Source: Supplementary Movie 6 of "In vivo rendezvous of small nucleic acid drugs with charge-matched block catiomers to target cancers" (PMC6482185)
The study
The authors mix short nucleic acids, such as small interfering RNA (siRNA), with a Y-shaped, positively charged polymer, inject them into the bloodstream of mice, and follow where they go, including in pancreatic and brain tumour models.

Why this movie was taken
It is one of three matching movies comparing forms of siRNA; here the siRNA is naked, with no carrier. Human pancreatic cancer cells (BxPC3) expressing GFP were grown as a tumour in a dorsal skinfold chamber on a living, anaesthetised nude mouse. Cy5-labelled siRNA (24 µg) was injected intravenously and the tumour was imaged by intravital confocal microscopy. Green: GFP, the cancer cells. Red: Cy5, the label on the siRNA. Left panel: merge; centre: GFP; right: Cy5. Snapshots every 30 min; the printed clock runs from 57 s to 16:00:57 (h:min:s), 33 frames. How clock zero relates to the injection is not stated. Scale bar 100 µm.

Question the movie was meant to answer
Does Cy5 signal appear in the tumour tissue over time, and if so, where and how much?

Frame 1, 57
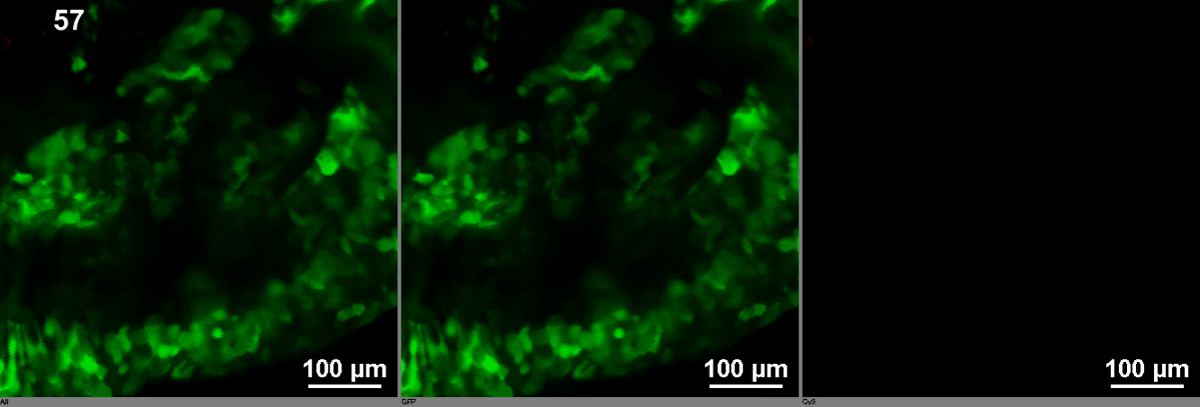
The system is a human pancreatic tumour living on a mouse's blood supply. The BxPC3 cancer cells make GFP, while the host's vessels, fibroblasts and immune cells carry no label. Here the cancer cells pack into nests and a curved band roughly 100 µm thick along the tumour's apparent margin, and their GFP brightness varies from cell to cell, through expression level or depth in the optical section. The dark areas between them probably hold host stroma and vessels, though dead tissue or cancer cells out of focus would look the same.

To reach these cells, injected siRNA must stay in the blood, leave through vessel walls, cross the matrix and be taken up. Naked siRNA is poorly suited to this: other work shows that serum nucleases cut it, the kidney filters such small molecules within minutes, and its negative charge hinders entry into cells. The experiment asks whether any of its Cy5 label nevertheless builds up in the tumour.

At 57 s the tumour holds essentially no detectable Cy5, apart from a minute speck near one edge, and no vessel is outlined by labelled blood. The siRNA may not have arrived, may already have cleared, or may be too dilute to detect; with clock zero undefined, this frame cannot separate these. Cy5 also reports the dye, not intact siRNA.

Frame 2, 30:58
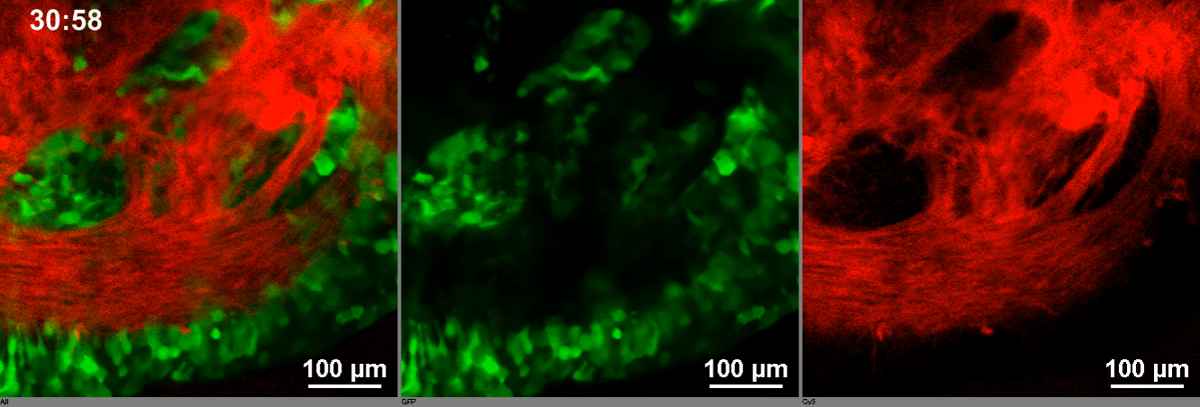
Within this half hour, Cy5 label has left the blood and flooded the tumour's stroma, while the cancer cell nests hold far less. Cy5 fills the GFP-poor regions and picks out wavy parallel strands, probably collagen-rich matrix with label in or bound to it. The nests stand out as sharp-bordered shadows: the largest shows roughly a sixth of the stromal signal and the upper nest about a quarter. That remainder could be label between the cells or light from above and below the section, so slight entry is not excluded. The signal also fades out across the inner edge of the outer cancer band.

Small, unbound siRNA or its labelled fragments could cross vessel walls this fast: in the same study's movie of ear skin, naked siRNA dimmed in the vessels and spread through the tissue within about ten minutes. Close cell-cell contacts and the siRNA's negative charge probably limit entry into the nests.

The brightest, saturated patch, beside the elongated nests, may be a vessel or a pool near a leak; its shape does not decide. A few bright spots at the outer band's inner edge could be host phagocytes.

The dark areas now look like stroma, as suspected, and label at 57 s had probably not yet arrived rather than already cleared; the two matching carrier movies also open without label.

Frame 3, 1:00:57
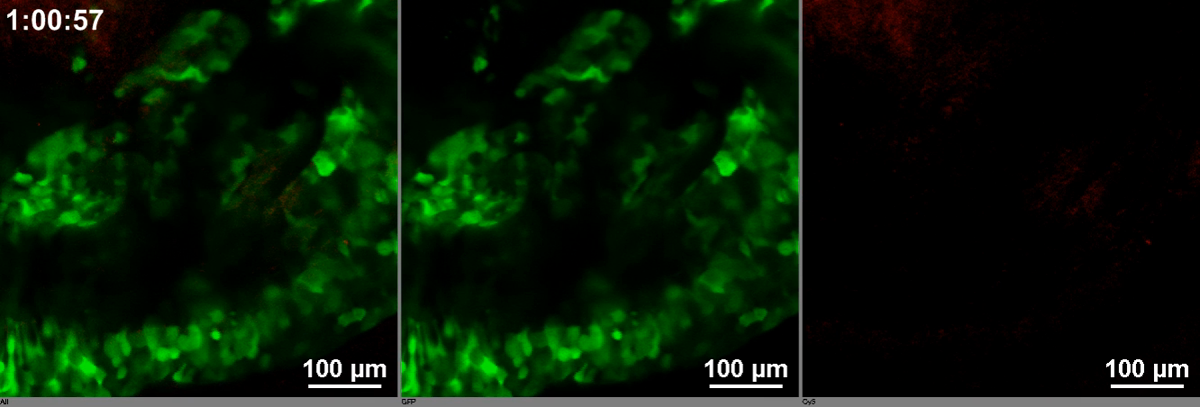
The tumour has lost nearly all the Cy5 label it took up, so naked siRNA or its fragments passed through the stroma mostly without being held there. The washout is uneven. The thick fibrous band between the nests and the outer cancer band empties almost completely, as does the once-saturated patch, while stroma beyond the upper nest still keeps about a tenth of its earlier signal. The GFP cells stay in the same arrangement, so a slight focus shift could not explain so broad a loss, though a change in detector settings can't be excluded.

Renal clearance probably emptied the blood, reversing the gradient so that label diffused back into vessels or drained away with interstitial fluid; in the study's ear-skin movie the naked label also faded from the tissue over about an hour. Emptying of the fibrous band means most label was not firmly bound to matrix, weakening that part of the earlier note.

The rest of the residue no longer follows the stroma. It lies over dim GFP tissue of the elongated nests, at sites that held only about half as much label as their surroundings at 30:58, and more faintly over the upper nest and the outer band's inner edge. This may be a little uptake or label trapped between cells. A speck near the outer band could be a phagocyte. The large opposite nest is almost empty.

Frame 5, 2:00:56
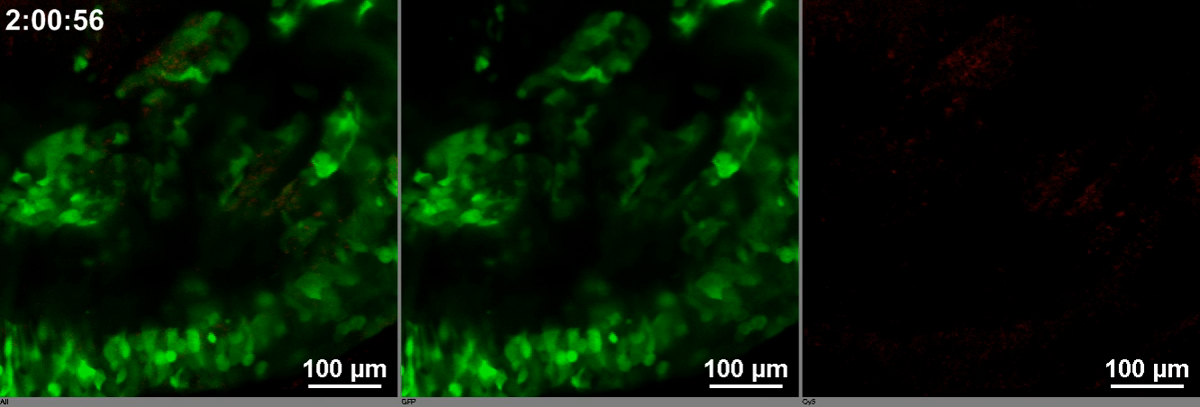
The tumour's remaining free label keeps washing out of the stroma, while a small fraction settles where the cancer cells are, so the label's distribution inverts. At 30:58 GFP-poor tissue held about four times the signal of GFP-rich tissue; by 2:00 GFP-rich tissue holds over three times that of GFP-poor tissue. Cy5 beyond the upper nest fades steadily to scattered specks. The faint, grainy signal over the upper nest and along the outer band roughly doubles, mostly by 1:30, and is still there at 2:00. The same GFP cells showed no Cy5 at 57 s, so this is not GFP leaking into the Cy5 channel. The GFP pattern barely changes over the first half hour and the upper nest stays put throughout, so refocusing is unlikely to explain its gain. Cells near the curved end of the outer band shift by about 5 µm between 1:30 and 2:00, so focus or tissue drift matters more there.

The patches over the elongated nests hold roughly steady as the stroma clears, suggesting label that is bound or internalised. Graininess would fit endosomes in cancer cells or phagocytes, or label caught between cells; this resolution cannot decide, and free dye or fragments would look the same as siRNA. The large opposite nest stays almost dark apart from faint specks over its upper part. All of this is far below the stromal peak.

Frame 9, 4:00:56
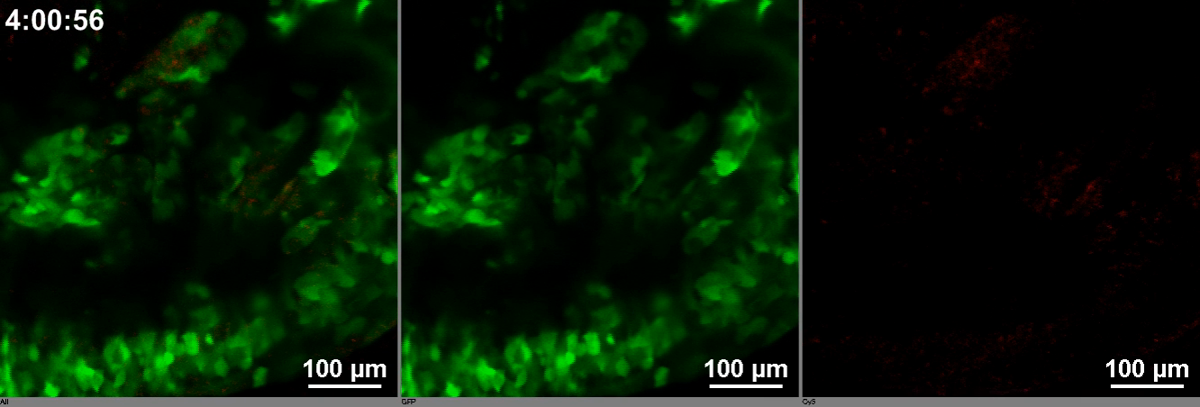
The tumour has moved from fast washout to slow retention: the little Cy5 label left after the first hour now stays where it lodged, mostly among the cancer cells. The signal over the upper nest climbs by about 40% to 3:30, then falls back to near its 2:00 level by 4:00. The nests and the outer band, and at the end even the stromal specks, brighten and then drop together. Detector or focus flicker is therefore likelier than uptake followed by sudden loss, although a little continued uptake could hide in the rise. The patches over the elongated nests persist with little net change, and the scattered specks in the stroma beyond the upper nest thin to about a third.

Free small molecules should keep leaving, so the persistent grains are probably bound or held inside cells, most likely in endosomes or lysosomes. Cy5 can outlast its siRNA there, so persistence does not show intact drug.

With no new stromal wave, the blood probably no longer supplies appreciable label, although slow uptake balanced by loss would look similar. The large opposite nest remains almost dark, and the outer band carries a faint haze of grains. The cancer cells keep their overall arrangement, and small GFP changes in the band fit tissue or focus drift.

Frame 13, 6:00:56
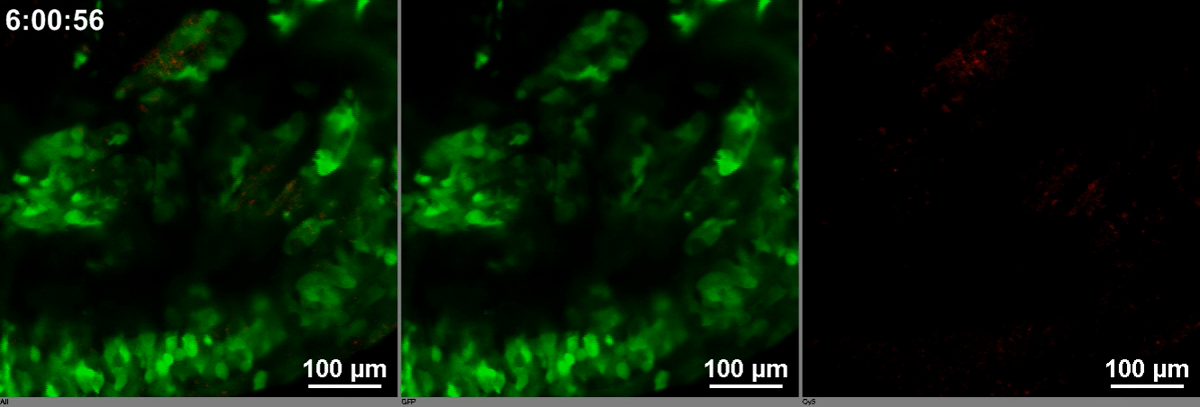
The tumour stays in slow retention. No new label arrives from the blood, and the small Cy5 residue thins a little further while keeping its places. The upper nest still holds the strongest signal, now as somewhat fewer, more distinct grains, and grains also persist over the elongated nests. The faint haze of specks along the outer band and between the nests weakens.

Label gathering into late endosomes or lysosomes while looser material is lost would produce this coarser pattern, but the change is close to frame-to-frame flicker, and bleaching or a small focus shift could also contribute. The GFP pattern is almost unchanged, so the cancer cells keep their arrangement and gross tissue movement does not explain the grains' persistence.

The large opposite nest remains almost free of Cy5 six hours into the recording. The stromal wave at 30:58 surrounded this nest as well as the upper one, so arrival of label alone does not explain the difference. Gaps between the cells, resident phagocytes, or dying or more endocytic cells in the upper nest are possible reasons; retention is local rather than a general property of the cancer cells.

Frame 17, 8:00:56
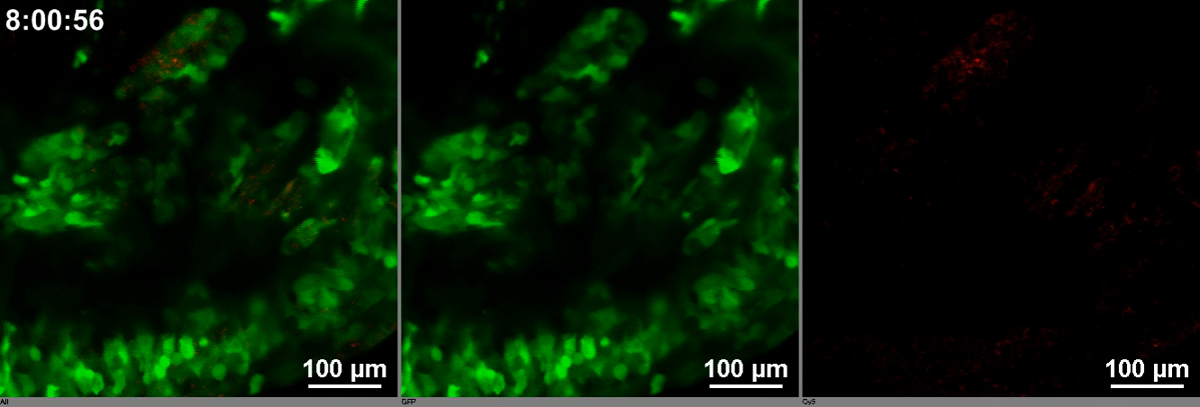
The tumour's small Cy5 residue has reached a plateau, with no measurable net gain or loss over these two hours beyond flicker. Grains keep their places over the upper nest and the elongated nests, and the outer band and nearby stroma still carry sparse specks. The slightly stronger signal at 8:00 than at 6:00 is within the flicker between neighbouring frames, so it does not show new delivery.

The thinning suggested at 6:00 did not continue, but the coarser pattern held: at about the same average signal as at 2:00, the upper nest's brightest grains are now nearly twice as bright. That fits label gathering into fewer, larger compartments such as lysosomes, though cells moving slightly in depth could contribute. The steady average argues against much bleaching.

The stromal wave left within about half an hour, whereas this fraction has lasted for hours, so it must be held far more tightly. It lies mainly over GFP-positive tissue, and the once brightly labelled fibrous stroma stays empty, which favours cells or the spaces between them over matrix fibres; sulfonated Cy5 fragments, if that is the dye form used, would cross lysosomal membranes poorly. The large opposite nest remains nearly free of label, and the GFP-expressing cancer cells show no clear rearrangement.

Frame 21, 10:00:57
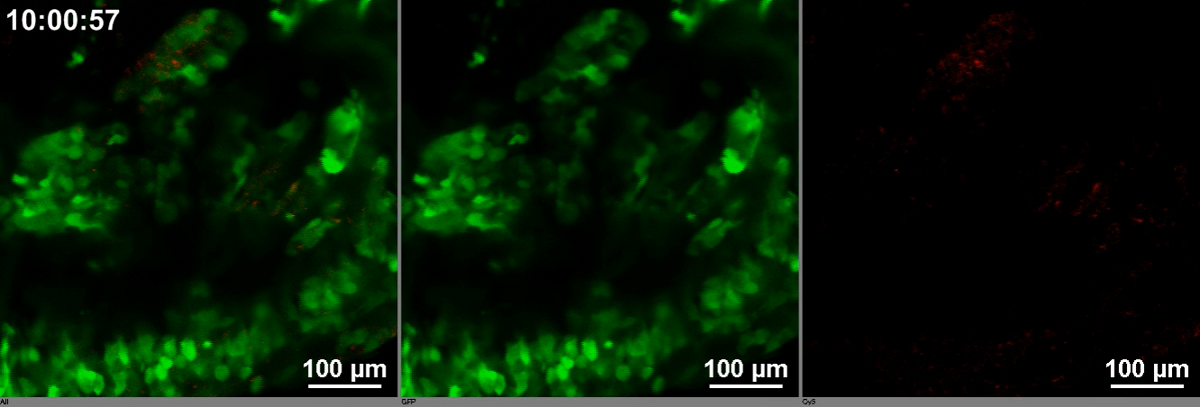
The tumour is still in slow retention: the Cy5 residue keeps its places, and any overall loss over these two hours is too small to separate from flicker. The signal rises to 9:00, dips everywhere at 9:30 and partly recovers by 10:00, which is not steady clearance.

One local change runs against that flicker. A Cy5 cluster at the upper tip of the narrow GFP-positive nest appears to move about 15 µm toward the outer band by 9:30 and nearly doubles in brightness by 10:00, even as the rest of the field is dimmer. Its travel exceeds the small shift of the surrounding cancer cells. A crawling phagocyte, vesicles gathering within one cell, or labelled material moving into the optical section would fit; fresh delivery is unlikely without a new stromal signal. A cluster at the nest's other end becomes a little clearer too.

Elsewhere, individual fine grains come and go while the larger clusters over the elongated nests persist, as expected of label held in groups of lysosomes or on fixed debris, with the faintest grains near the detection limit.

The large opposite nest stays nearly free of label. The cancer cells hold their overall arrangement, with minor changes in outline and brightness, clearest in the band near the narrow nest, that could be cell movement or focus drift.

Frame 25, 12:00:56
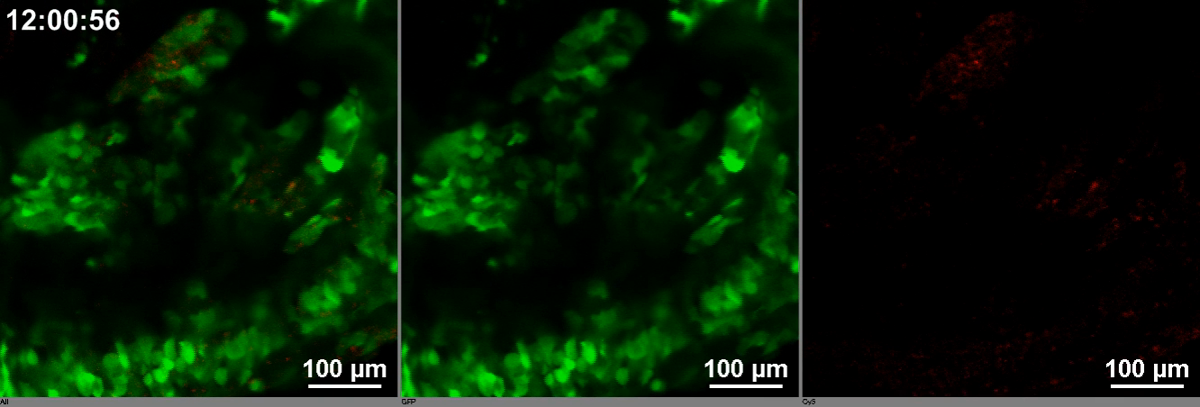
The tumour's Cy5 residue is still in slow retention: it stays in the same places, and the apparent gain at 12:00 is probably flicker rather than new uptake. In that single half-hour step, Cy5 strengthens over the upper nest, the elongated nests, the outer band and even the label-poor large nest, all together. It rises from an unusually faint frame at 11:30 to a level already reached at 9:00. Uptake by separate cell groups would hardly jump in step, whereas detector gain or a slight focus change would affect all of them.

The GFP-expressing cells are the same ones in the same arrangement before and after, only slightly brighter and shifted by a couple of micrometres near the narrow nest. There is thus no sign that the cancer cells rearranged or that the section moved to a different layer of tissue.

The bright cluster at the narrow nest's upper tip, which had moved earlier, now stays put, as lodged material or a resting phagocyte would. No diffuse stromal wave returns, which argues against fresh supply from blood. The large opposite nest carries a few faint specks over its upper part, as it did in earlier bright frames, so it is poor in label rather than empty.

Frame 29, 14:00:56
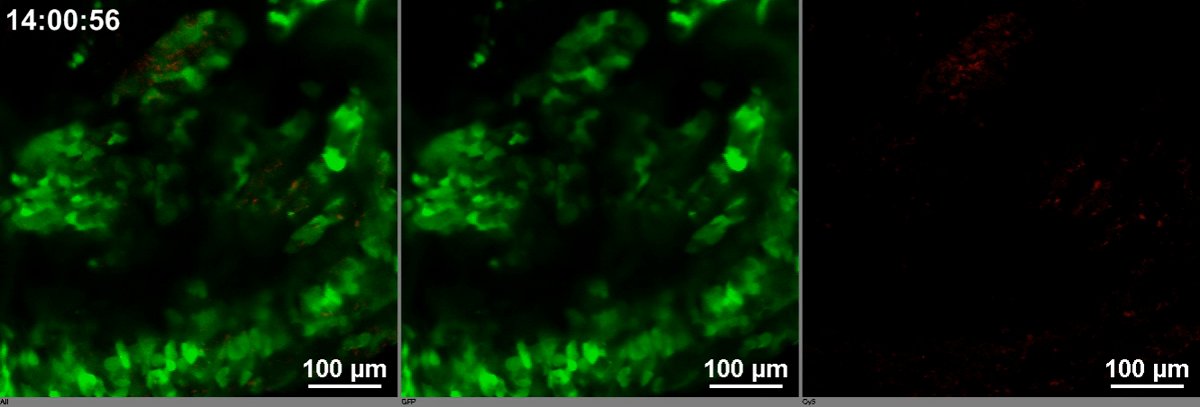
The tumour is still in slow retention. Its Cy5 residue stays in the same places, and the average signal over the nests wavers from frame to frame without a clear trend. At 14:00 the faintest grains thin, mainly along the outer band and over the upper part of the large opposite nest, but this is within the flicker seen before. Over the upper nest, the brightest grains dim by about a quarter across the two hours, more than the nest's average does. Label spreading among vesicles, or the brightest grains drifting out of focus, could explain that.

The residue is not wholly fixed. Near the narrow nest's upper tip, the cluster nearest the cancer cells shifts only slightly, but a second one in the gap beside it moves about 8 µm toward the outer band between 13:30 and 14:00 and becomes brighter and more compact. The neighbouring cluster and cancer cells do not travel with it, so simple tissue drift is not enough. A label-carrying phagocyte crawling through the stroma is a good candidate, although debris carried by another cell would look the same.

The GFP-expressing cells keep their arrangement. No stromal wave returns, so the blood still shows no sign of delivering fresh label.

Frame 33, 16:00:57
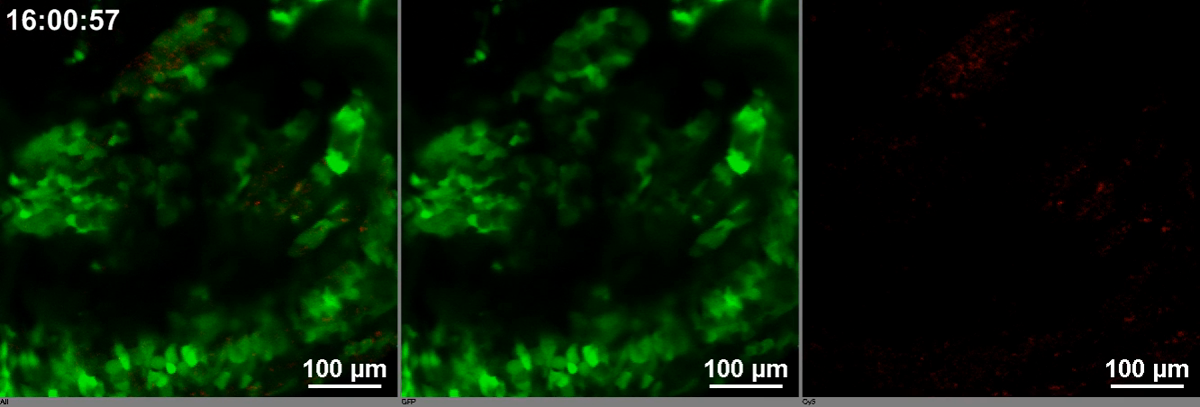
The tumour ends the recording in slow retention, with the Cy5 residue neither growing nor clearly clearing. Label over the upper nest and the elongated nests keeps its pattern, although the upper nest's brightest grains dim a little further while its average holds. Faint specks over the upper part of the large opposite nest are visible again at 16:00, so their thinning at 14:00 was probably flicker.

Between 14:00 and 14:30 the cells around the narrow nest and the curved end of the outer band shift together by about 6 µm, a movement of the tissue rather than of individual cells. The second Cy5 cluster near the narrow nest goes a few micrometres further than they do, reaches the inner edge of the outer band, and then stays there beside the cancer cells to the end. That fits a phagocyte that has come to rest or lodged debris better than freely diffusing label. The GFP-expressing cells otherwise keep their arrangement.

Over the whole movie, the stroma received one brief wave of label and lost most of it within about half an hour, leaving a sparse, uneven residue mainly where the cancer cells are. Naked siRNA label therefore reaches this tumour but is mostly not kept. The half-hourly sampling may have missed the true peak, and Cy5 cannot show whether the residue is intact siRNA, inside cancer cells or able to silence a gene.

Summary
BxPC3 cancer cells form GFP-positive nests and an outer band, separated by unlabelled regions that are probably host stroma. Injected siRNA label must leave the blood, cross this stroma and be taken up; naked siRNA is known to be degraded and filtered by the kidney, with a blood half-life of about 5-10 min [PMC7600125]. At 57 s the tumour held almost no Cy5. By 30:58 label had flooded the stroma and picked out wavy strands, while the nests held a quarter or less of that signal. By 1:00:57 most had gone, probably because renal clearance emptied the blood and unbound label diffused or drained away; the fibrous band emptied fastest. By 2:00 the distribution had inverted: a faint, grainy signal doubled over the upper nest and outer band and persisted over the elongated nests, leaving the stroma nearly clear. This residue kept its places to 16:00:57 without a clear net change. Its grains became coarser over the first eight hours, and rises at 3:30, 9:00 and 12:00 affected the regions together and were probably flicker. Two clusters near the narrow nest moved by roughly 10-15 µm in late steps. The residue is probably held in endosomes, lysosomes, phagocytes or between cells rather than on matrix fibres. Cancer cells kept their overall arrangement, with small tissue or focus shifts.

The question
Yes, Cy5 appears in the tumour, but mostly briefly and in stroma. It is nearly absent at 57 s, strong between the nests at 30:58 and largely gone by 1:00:57. A weak residue, far below that peak, stays over the upper nest, the elongated nests and sparsely along the outer band from 2:00:56 to 16:00:57, while the large opposite nest remains nearly free. In the last frame GFP-rich tissue shows about nine times the Cy5 of GFP-poor tissue. The movie answers when and where clearly at tissue scale, but how much only relatively, because weak signal may be cut off by the display. Half-hourly sampling may miss the peak, clock zero is undefined, and Cy5 cannot show intact siRNA, entry into cancer cells or gene silencing.

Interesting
First, nests differ: the upper one keeps label while the large opposite one stays almost empty, although labelled stroma surrounded both at 30:58. The difference is clear in this plane; its cause is a guess, perhaps gaps between cells, phagocytes or dying cells. Macrophage and death markers, with image stacks, would test this.

Second, label lodged where the early wave was weakest: the bright fibrous stroma emptied, while the shadowed nests gained grains after the wave had left and kept some for about 14 hours. I am confident of the reversal, less of the mechanism, which could be slow entry followed by lysosomal trapping. Imaging every minute with neutral and charged tracers of matched size, lysosome labels, a free-Cy5 control and a dual-labelled siRNA reporting cleavage would test it.

Third, a Cy5 cluster beside the narrow nest moved about 8 µm in one half hour after 13:30, apart from its neighbours, then came to rest at the outer band. A label-carrying phagocyte is a plausible guess, but the cell itself is unseen. A macrophage reporter and imaging every few minutes would tell.

